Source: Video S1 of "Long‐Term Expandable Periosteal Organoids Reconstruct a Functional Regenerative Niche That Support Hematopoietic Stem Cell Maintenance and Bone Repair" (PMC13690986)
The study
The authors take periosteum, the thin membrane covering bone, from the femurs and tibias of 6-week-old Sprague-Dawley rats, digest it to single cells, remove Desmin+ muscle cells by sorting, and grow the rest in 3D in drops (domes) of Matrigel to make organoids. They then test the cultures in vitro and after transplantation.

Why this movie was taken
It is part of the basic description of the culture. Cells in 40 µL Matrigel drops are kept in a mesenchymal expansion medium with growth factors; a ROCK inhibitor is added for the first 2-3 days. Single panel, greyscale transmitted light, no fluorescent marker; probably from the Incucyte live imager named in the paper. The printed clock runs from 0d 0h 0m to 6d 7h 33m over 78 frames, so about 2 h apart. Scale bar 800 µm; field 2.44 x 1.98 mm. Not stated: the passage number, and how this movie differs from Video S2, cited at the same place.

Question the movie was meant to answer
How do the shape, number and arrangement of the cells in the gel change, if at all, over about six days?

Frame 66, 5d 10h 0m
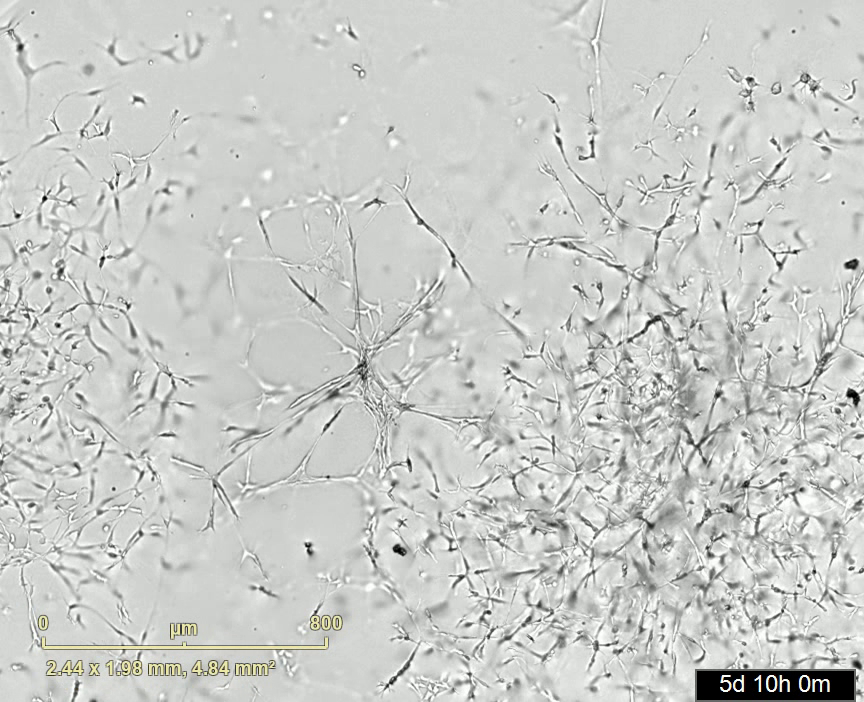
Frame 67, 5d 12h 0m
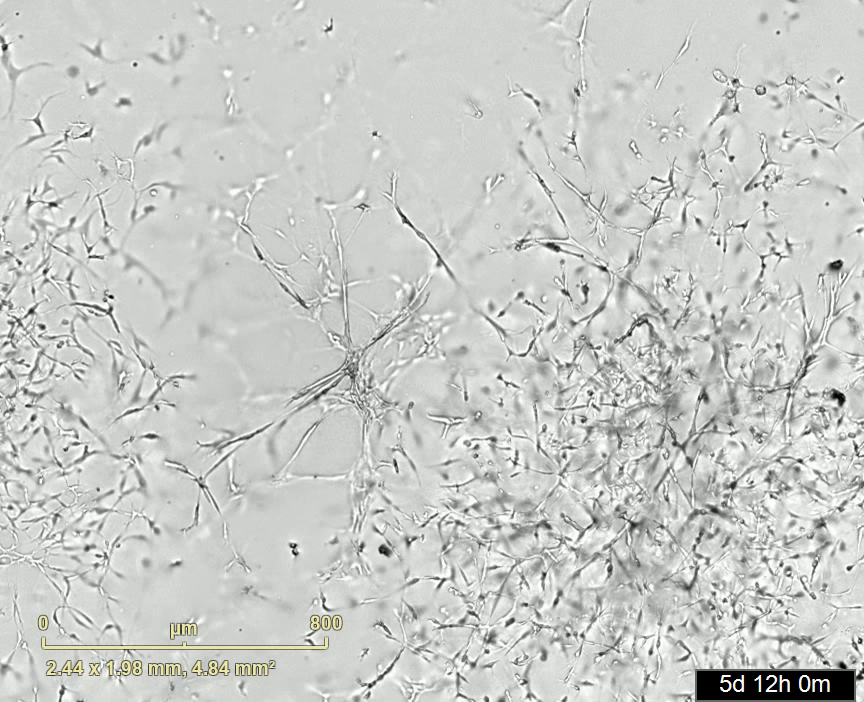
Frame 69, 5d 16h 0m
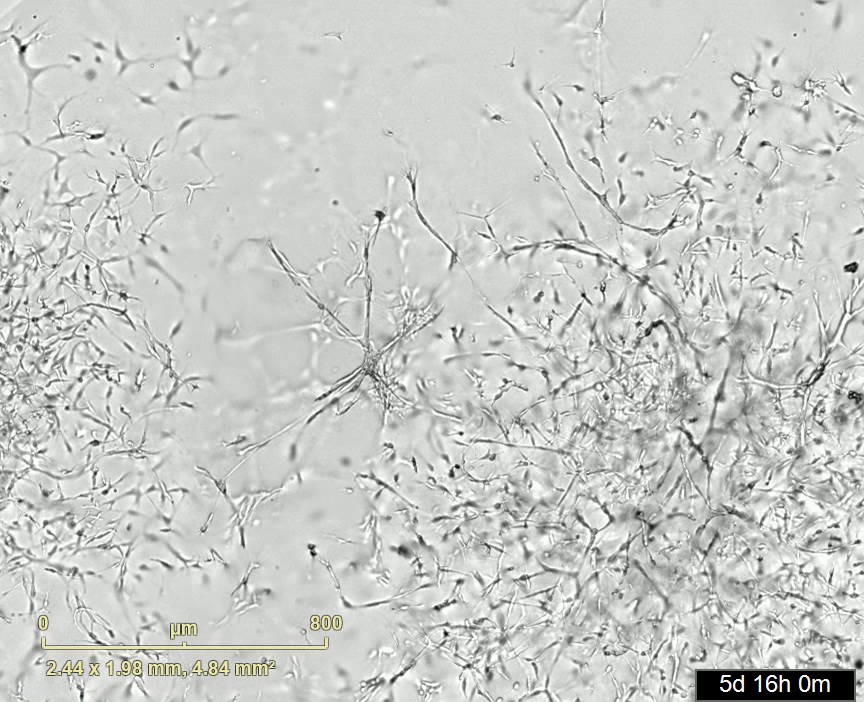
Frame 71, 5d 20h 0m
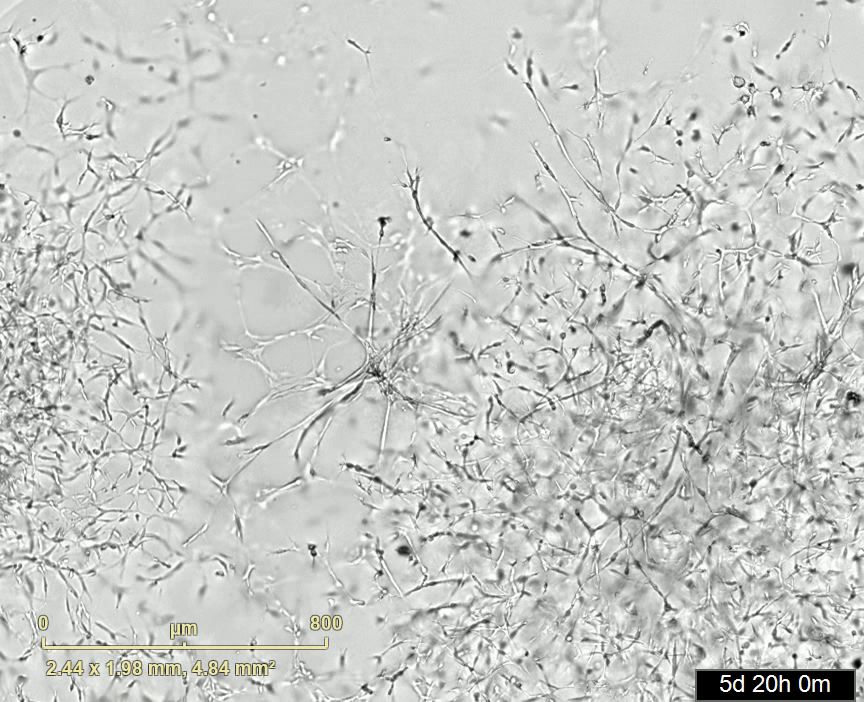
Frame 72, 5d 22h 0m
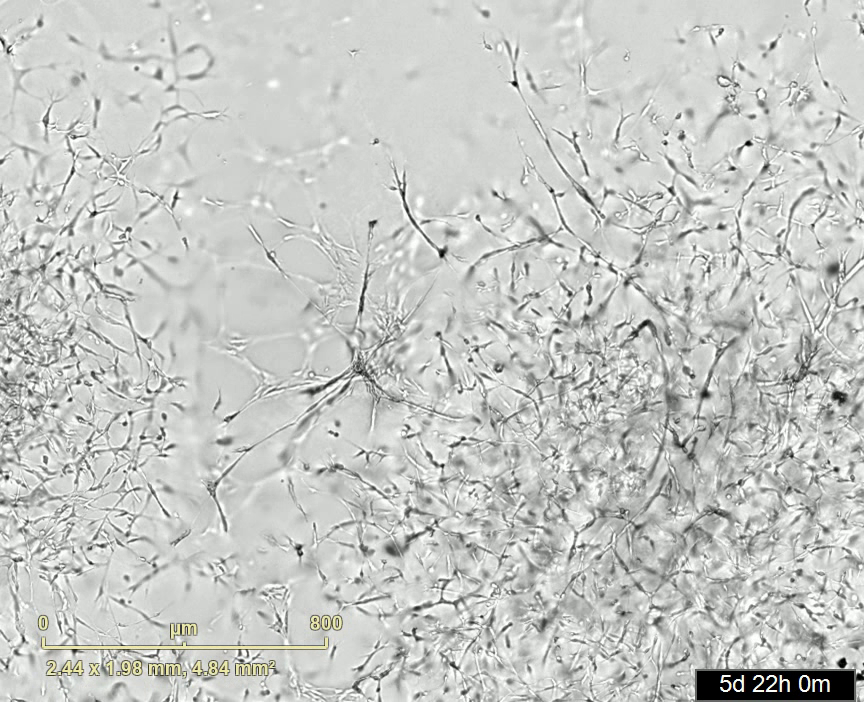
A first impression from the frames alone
Two straight-armed stars shorten into bristly tufts over about the same period while the mesh keeps filling. Seen: from about 5d 12h the central star's long arms shorten or are lost, and a feathery tuft of short fine processes occupies the mesh-facing side of its core. From about 5d 18h the far-right star's long arms fade and its node becomes a dense dark tuft by 6d 2h to 6d 7h. The surrounding mesh and left colony grow denser. Inference: the two stars may share a timed or type-specific change, such as loss of a survival factor, vessel-like regression, depletion of medium, or release of tension as the gel deforms. The notes treat only the central star. Crowding and focus could hide arms of the far-right star, so that half is weaker.

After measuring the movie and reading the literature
Some long cell strands shrink into knots
In a drop of gel seeded with bone-membrane cells, one star-shaped colony shortens some of its arms while others stay, the second star's loss of arms is mostly a focus effect, and in a second movie a few long strands pull themselves into small knots one at a time while the gel around them barely moves.

The first reader saw two straight-armed stars shorten into bristly tufts over the same day. Re-examined, one of two stars does so, and only in part.

In the central star 2 of 6 arm directions measurably shorten. The north arm goes from over 200 px at frame 70 to 107 px at frame 77, darkening as it does; the east arm shortens and merges with the mesh. The southwest arms and the northwest tip keep their reach, the south arm is lost or defocused, and the northeast one is covered. Fine texture around the core rises two- to threefold on the north, northeast and northwest but not on the south and southeast, so 'mesh-facing' is only partly right, and a similar lattice was present earlier. I cannot tell the star's own processes from incoming cells.

The far-right star is mainly a focus and crowding effect: its dark tuft lies where a blurred fan of strands was visible a day earlier, its arms remain traceable in defocused contrast, and nearby debris blurs in the same frames.

The other movie, a whole dome, does not show a star becoming a bristly tuft. It does show strands becoming smooth oval knots. Among 14 candidates chosen by a line filter at frame 48, 2 clearly compact (one strand, one small star), 2 probably, 1 is uncertain, and 9 do not or are lost in crowding. Two more clear cases were picked by eye. Strand A shortens from about 560 to 190 um in about 12 h while its surroundings strain by 0.3% or less; candidate 12 goes from about 630 um to a small knot with local strain of at most 2.5%. The strain measure recovered a synthetic 6% shrink as 4.8-5.9%. The dome edge is steady until about frame 60 and then retreats. Strand lengths are eye-read, since the automatic measure failed its control.

Seen: unequal arm fates, local and unsynchronised strand compaction, later dome shrinkage. Untested: actomyosin, detachment, cell death, endothelial or muscle identity, and whether main-movie arms and S2 knots are one process; the different end points speak against equating them. A shared timed change is not supported, and passive squeezing is too small.

The source paper reports dome compaction and early endothelial loss but, in the passages read, no strand behaviour; its figures could not be opened. The nearest opened paper is PMC3974837, contractile collapse of endothelial cords on Matrigel. What is left as new is modest: spontaneous one-by-one knotting of a minority of strands in periosteal domes, in a single movie.

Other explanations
1. Optical only: ~60% as main cause for the far-right star; ~25% for the central star. For: debris and arms defocus. Against (central): north arm and end knob come in progressively in focus; S2 knots stay sharp.
2. Passive squeezing by the gel: ~7%. For: core drift of ~10%, dome compaction. Against: S2 strands lose about two thirds or more of their length with local strain of 0.1-2.5%.
3. One shared timed signal (factor loss, medium depletion): ~7%. For: both main-movie changes fall within a day. Against: second star mostly optical; unequal arms; S2 events spread over about f48-f68, roughly 40 h.
4. Vessel-like regression: ~10%. For: paper reports endothelial loss in early passages. Against: no marker, no visible fragmentation; passage unknown. Not excluded.
5. Contracting muscle fibres from cells that escaped the Desmin sort: ~8%. For: long straight strands rounding into oval knots would fit; 'complete mechanical separation was challenging'. Against: Desmin+ cells were depleted. Untested.
6. Death and rounding-up: ~8%, untested; the paper's live/dead data show high viability of whole organoids, not of these strands.

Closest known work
Nearest opened: PMC3974837 (passages): endothelial cords on Matrigel retract and collapse through MLC-2 contractility after CXCL4+VEGF, deforming the gel. Same: cords on/in Matrigel pull in. Differs: endothelial line, plated on top, induced, at 24 h. Left as new: spontaneous one-by-one compaction of strands inside periosteal domes on days 4-5 with almost still surroundings.
PMC13690986 (source, opened): same domes and bulk compaction; no strand-level account found.
PMC12524158 (passages): MRC-5 fibroblast cords in Matrigel, aggregates with radial sprouts, some tubes disconnecting by 72 h with cell death; no strand-to-knot time course.
PMC9600603 (passages): HUVEC tubes on Matrigel disintegrate after 24 h; 2D.
PMC6629071 (not opened, abstract only): MSCs contract collagen gels in bulk.

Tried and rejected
Automatic strand length in S2: no-strand control (16-34 px) overlapped the strand (30-54 px), and integrated darkness of strand A did not separate from control either, so S2 lengths are eye-read. Texture-threshold dome area grew because outside cells were included. First radial-edge dome estimate was unreliable before f58; repeated with a restricted radius, quartiles still 504-562 px at f50, so a few percent of early shrinkage could be missed. First strain estimate gave -2 to -4% at f60-70 with inliers down to 0.34; repeated in shorter windows with a synthetic control, median worst match only 0.43-0.48. Template core tracking jittered; core set by eye. The line filter did not pick strand A itself among its 14 candidates, so it is not a complete census. My first draft said no star-like case occurs in S2; candidate 11 corrects that.

